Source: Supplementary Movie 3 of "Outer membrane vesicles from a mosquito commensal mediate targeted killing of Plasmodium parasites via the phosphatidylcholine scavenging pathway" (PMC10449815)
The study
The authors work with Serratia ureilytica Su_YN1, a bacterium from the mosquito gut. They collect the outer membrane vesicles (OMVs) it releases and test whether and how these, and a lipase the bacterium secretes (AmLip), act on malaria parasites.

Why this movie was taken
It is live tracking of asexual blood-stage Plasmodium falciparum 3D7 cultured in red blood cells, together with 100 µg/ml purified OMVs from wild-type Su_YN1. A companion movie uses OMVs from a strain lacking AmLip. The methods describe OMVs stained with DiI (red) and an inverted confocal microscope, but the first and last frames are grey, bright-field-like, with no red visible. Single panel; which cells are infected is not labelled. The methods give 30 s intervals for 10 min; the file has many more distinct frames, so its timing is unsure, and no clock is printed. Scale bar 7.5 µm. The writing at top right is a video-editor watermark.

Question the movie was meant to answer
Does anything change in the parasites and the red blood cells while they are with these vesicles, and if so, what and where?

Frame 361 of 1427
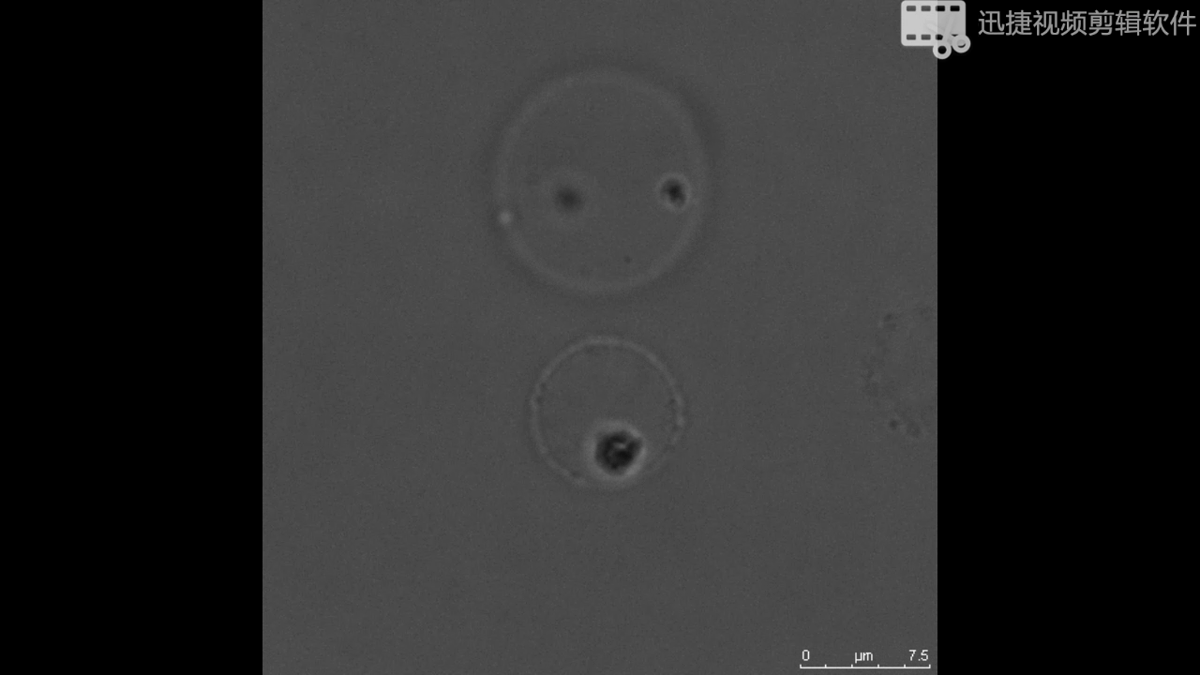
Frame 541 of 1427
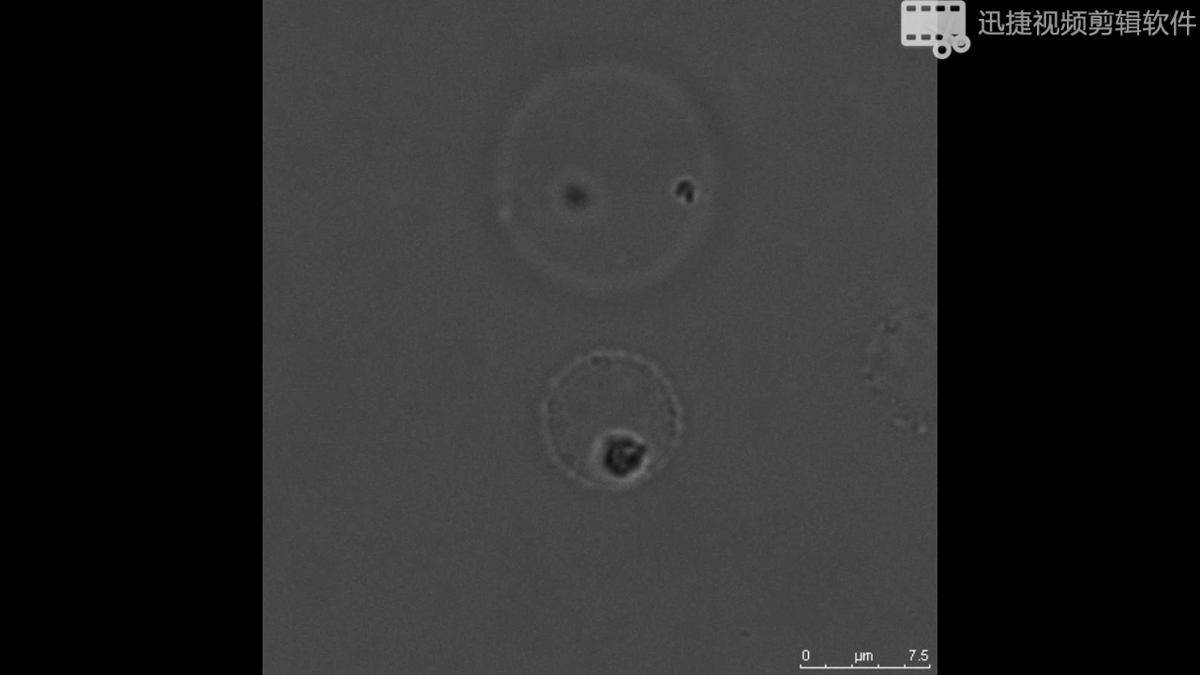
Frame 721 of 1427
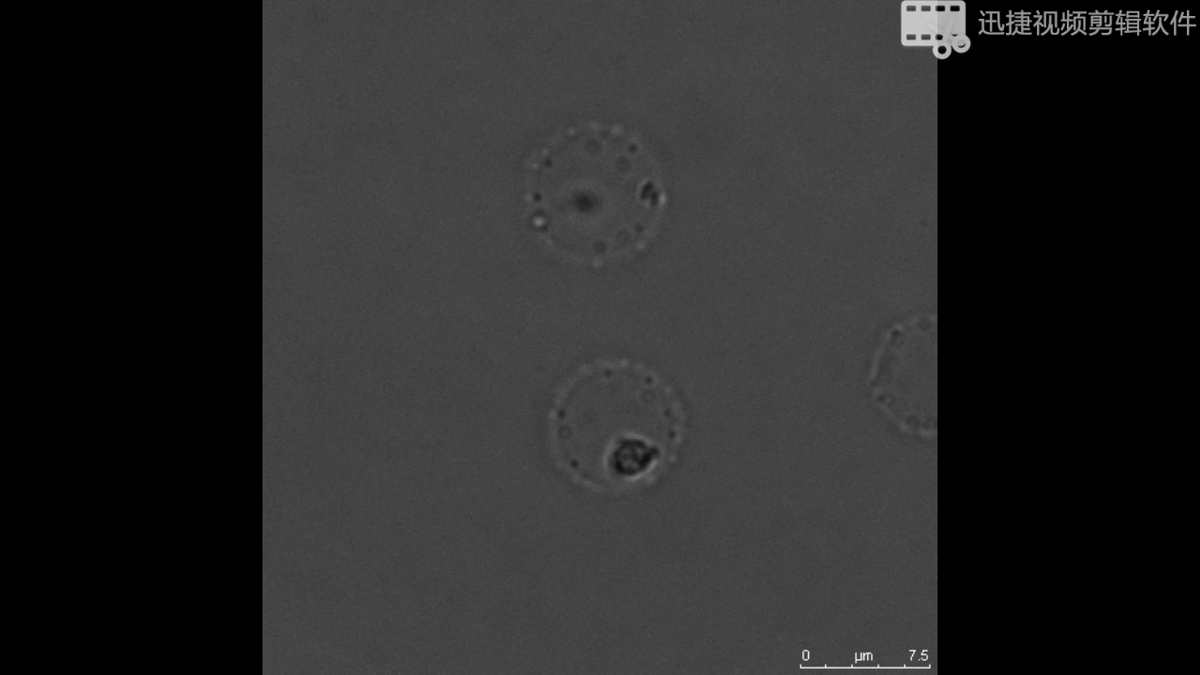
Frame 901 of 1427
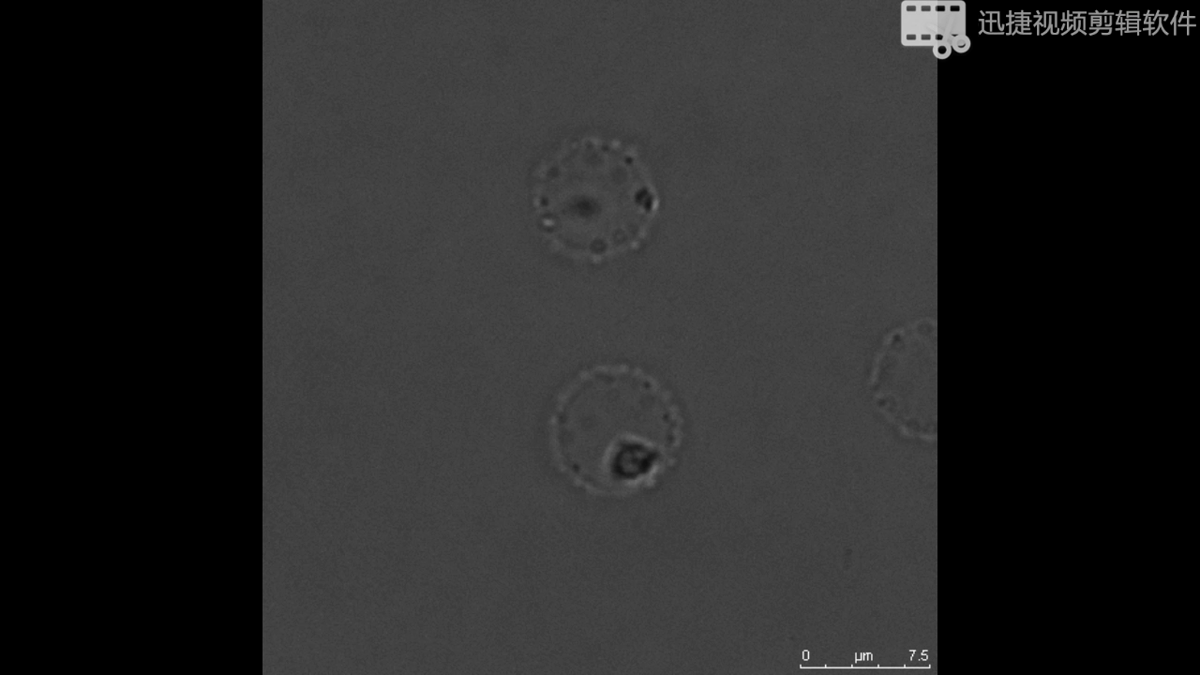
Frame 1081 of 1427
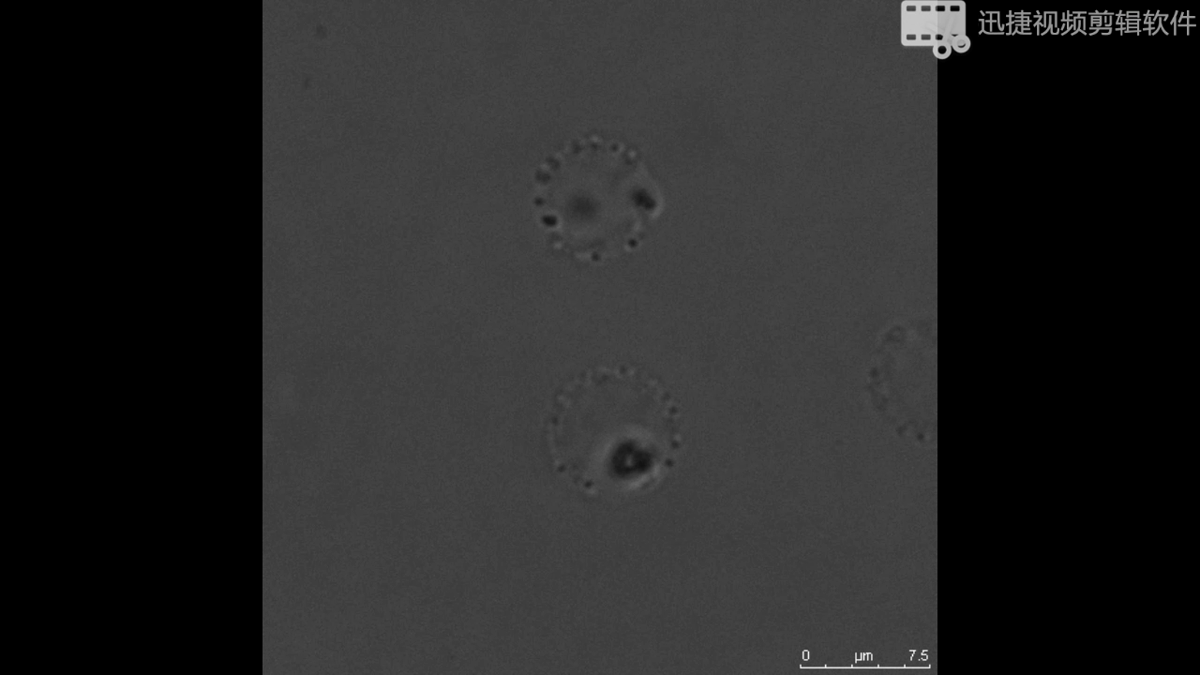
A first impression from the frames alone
A red cell that was slowly spreading abruptly reverses, contracts and beads while its neighbour stays still. Seen: the outline is large and smooth at frame 541, smaller at 571, and beaded by 611 at about 10 µm; it reaches about 8.2 µm by 721. The lower cell and its parasite stay equally sharp, so whole-field defocus cannot be the cause. Inference: the membrane or its attachment may have passed a threshold, such as outer-leaflet lysolipid overload, sudden release from glass, or a leak relieving swelling. Spreading followed by sudden collapse is not what steady lipid removal alone would predict.

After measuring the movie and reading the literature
Enlarged infected red cell suddenly lurches, shrinks, beads
In bacterial vesicles carrying a lipase, one already pale red cell with dark parasite-like bodies slowly widened for about 550 movie frames, then within a few frames jerked sideways and began shrinking to nearly half its width while its rim broke into beads; a neighbour had shrunk and beaded more gently about 500 frames earlier.

No leak, pore, lipid or glass contact was measured, and the abrupt event was seen in one of two cells that could be followed. What follows is secure as description, not as mechanism.

The upper red cell, pale and holding dark bodies likely to be parasites or pigment, does reverse abruptly. Its fitted diameter rises from 10.7 to 12.0 µm by frame 541, then falls to 10.0 by 580, 7.7 by 721 and 6.6 by 901, against frame-to-frame noise of 0.04 µm. The first 2 µm go in about 21 frames; the rest decays roughly exponentially. Beads appear on the rim meanwhile.

Focus was the main worry. The contraction survives it: two landmarks approach from 10.45 to 6.47 µm with the outline while the neighbour stays equally sharp. The earlier widening is less secure, since the rim blurred as it grew, a rise near frames 200-250 goes with a focus change, and one landmark was moving within the cell.

The first reader missed a lurch. At 556-559, before any shrinkage, the cell jumps 8.2 px, where the largest earlier step in that stretch was 1.7; it jumps 13.3 px at 571-574. The neighbour moves 2.0 and 1.1 px. But the central dark body stays put in the first jump, so tilt or a tether is possible.

The neighbour was not simply still. It shrank and beaded over frames 46-88, from 10.3 to 9.3 µm, and was still shrinking slowly. Thus two of two cells shrink and bead, at different times; one of two clearly widens and lurches first. The single cell with AmLip-lacking vesicles stays smooth, as does the paper's uninfected cell.

I favour threshold failure of a tense, enlarged envelope, with lipid loading as a possible cause. Sudden motion with contraction recalls haemolysing red cells; shrinkage with surface particles recalls liposomes under melittin. Against it, the interior was as pale as background from frame 1 and shows no step at onset. The upper cell's area loss exceeds what a rounding disc allows; the lower cell's barely does. Printed scale and timing are doubtful, so only ratios and frames are safe.

The paper states that infected cells become "blistered and shrunk", and Fig. 4b shows it. The widening, lurch and cell-by-cell timing are not described in what I read. This is a real kinetic detail of a reported effect, resting on one clean event. More cells, with a leak dye and z-stacks, would decide the cause.

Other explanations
(1) Lipid or lysolipid loading to a limit, then collapse: about 25%, may be the cause of the above. For: OMV dye coats the rim before beading in Fig. 4b; melittin gives area increase and, under other conditions, rapid shrinkage with surface particles in liposomes. Against: no lipid measured in this cell.
(2) Release from a glass or local tether: about 13%. For: the lurch; the central body stays fixed while the rim shifts; the cell was nearly stationary by 451-556. Against: it drifted freely while large (median step 3.5 px in frames 4-300); it stayed steady after shrinking; rounding at constant area cannot give the whole shrinkage.
(3) Light or dye damage: about 8%. For: illumination not stated. Against: one AmLip-lacking cell and one uninfected cell series unchanged, doses unmatched.
(4) Focus, tilt or height only: about 3% for the contraction; it is a real contributor to the apparent widening and to the sharpening. Against: landmark separation fell 38%, neighbour unaffected.
(5) Splice or stage jump: about 1%.
(6) Natural egress: low; no merozoites released, dark bodies remain.

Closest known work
NEAREST: PMC10449815 (source, opened by keyword) already reports blistering and shrinking. What is left as new: in 1 of 2 cells, slow widening and a sudden lurch before the shrinkage, its fast-then-slow time course, and different timing in the two cells.
NEAREST OUTSIDE: PMC10097772 (opened by keyword): electroporated red cells swell to a critical volume, then sudden motion, contraction and haemoglobin expulsion. Same: swelling, lurch, contraction. Differs: electrical trigger, about 1.5 s, haemoglobin-filled, uninfected.
PMC3705284 (opened by keyword): melittin on giant liposomes, area increase in some conditions and shrinkage with surface particles in others. Differs: pure lipid, peptide.
PMC5824807 (opened by keyword): P. berghei gametocyte egress with swelling, pore and vesiculation. Differs: natural and parasite-driven.
PMC4233320 (opened by keyword): ghosts vesiculate within 5-8 min at 37 °C. Differs: low ionic strength, curling, inside-out vesicles.
PMC2800117, PMC4197780, PMC8188222: search-result openings only, not opened.

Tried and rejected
First rim fit started from wrong coordinates; discarded. Focus-only contraction, splice and stage jump tested and rejected. Interior brightness as a leak measure was uninformative. Landmarks as proof of the earlier widening failed, because the dark body moved within the cell. Absolute area and volume not used because the scale is doubtful. Time per frame not assigned: 10 min over 1427 frames gives about 0.4 s, unverified. A two-cell "same sequence" claim was dropped: only shrinkage with beading is shared. No further pixel test was run after the first hand-in; the changes are to counts, limits and probabilities.

